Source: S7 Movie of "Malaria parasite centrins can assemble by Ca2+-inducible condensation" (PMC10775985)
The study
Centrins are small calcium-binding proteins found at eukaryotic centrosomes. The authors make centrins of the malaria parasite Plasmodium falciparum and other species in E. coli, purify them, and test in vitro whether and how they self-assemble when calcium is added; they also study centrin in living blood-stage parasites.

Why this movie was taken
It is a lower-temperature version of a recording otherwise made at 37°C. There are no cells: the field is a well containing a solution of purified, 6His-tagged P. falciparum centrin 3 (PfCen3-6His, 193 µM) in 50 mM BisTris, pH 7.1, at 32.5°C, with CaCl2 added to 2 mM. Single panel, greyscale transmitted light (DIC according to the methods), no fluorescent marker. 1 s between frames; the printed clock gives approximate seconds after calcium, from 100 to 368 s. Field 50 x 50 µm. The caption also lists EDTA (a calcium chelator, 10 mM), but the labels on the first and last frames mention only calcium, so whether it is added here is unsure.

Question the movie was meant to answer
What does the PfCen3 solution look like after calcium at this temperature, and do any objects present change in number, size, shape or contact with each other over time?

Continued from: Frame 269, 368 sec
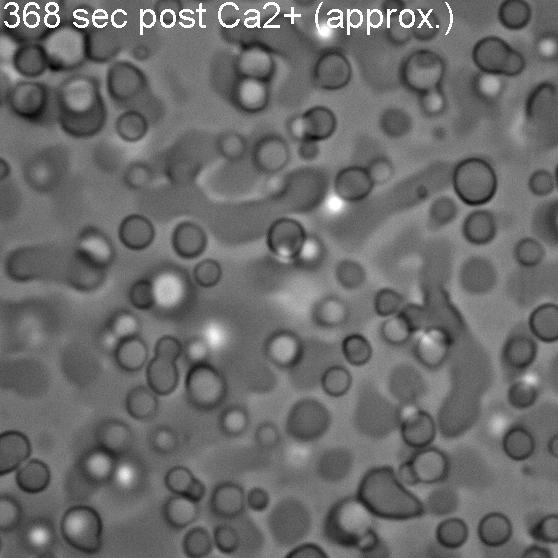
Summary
Purified PfCen3 forms a dense, protein-rich phase without cells or partner proteins. In centrins generally, calcium binding can expose hydrophobic surfaces and drive self-assembly [PMC8622359]; here the contacts are probably weak and short-lived, because the dense phase flows. By 100 s, mostly round droplets about 1–2.5 µm across were already present. They landed and spread within seconds from the start (100–106 s) and visibly fused from about 123 s, so by 236 s much of the glass carried patches and thin film. Some edges seemed pinned: added liquid thickened patches without widening them (314–322 s). Elsewhere, droplets thinned into film. Coalescence also appeared among droplets probably still in suspension: two at the upper left rounded into one sphere by 250 s, and an elongated body at the upper right became nearly spherical by 357 s. At 368 s, after a focus shift, droplets, patches and films still coexisted. PfCen3 therefore remained mostly liquid, without visible general dissolution.

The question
The movie answers partly. After calcium, the solution contains refractile, liquid-like PfCen3 droplets. Their size, shape and contacts clearly change: they fuse and round up (241–250 s, 345–357 s) or flatten on the glass (100–106 s, 274–278 s). Bright bodies in view rise from about 18 at 100 s to 50 at 236 s and 80 at 345 s, but settling and focus prevent a true count, and fusion removes individuals. The movie cannot show when droplets first formed or that calcium caused them, as it has no pre-calcium view or calcium-free control. The companion 37°C recording begins at 30 s with only a few bright bodies and fills over the next three minutes, which fits assembly after calcium, but differing focus and contrast rule out comparing rates. EDTA is unlikely to have acted here: in the companion PfCen3 recording with EDTA the spheres persist but are reported no longer to fuse or wet, whereas here fusion continues to the last second. Lack of dissolution alone would not have excluded it.

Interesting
1. Several small bright bodies at the upper left and upper right stay fixed without spreading from 100 to 345 s, while neighbours flatten. They could be less fluid protein, or attached to poorly wettable spots. One fixed droplet near the lower edge finally merged with its neighbour at about 304–311 s, which favours attachment over hardening there. Low to moderate confidence; fluorescence recovery after bleaching and passivated glass would separate these explanations.

2. Close pairs fuse at very different speeds: the large upper-left pair stays separate from 284 s to the end, although another droplet partly hides the smaller partner after about 312 s, while other droplets join in seconds. A thin layer of solution, surface charge or droplet ageing could delay fusion. Moderate confidence that the delay is real, since some apparent contacts are at different heights. Three-dimensional imaging and varied salt would test this.

3. Droplets keep arriving almost six minutes after calcium, despite continuous loss to the glass. Settling is confident; continued condensation or growth is only possible. Whole-depth imaging from before calcium, with measurements of dilute-phase protein, would distinguish them.

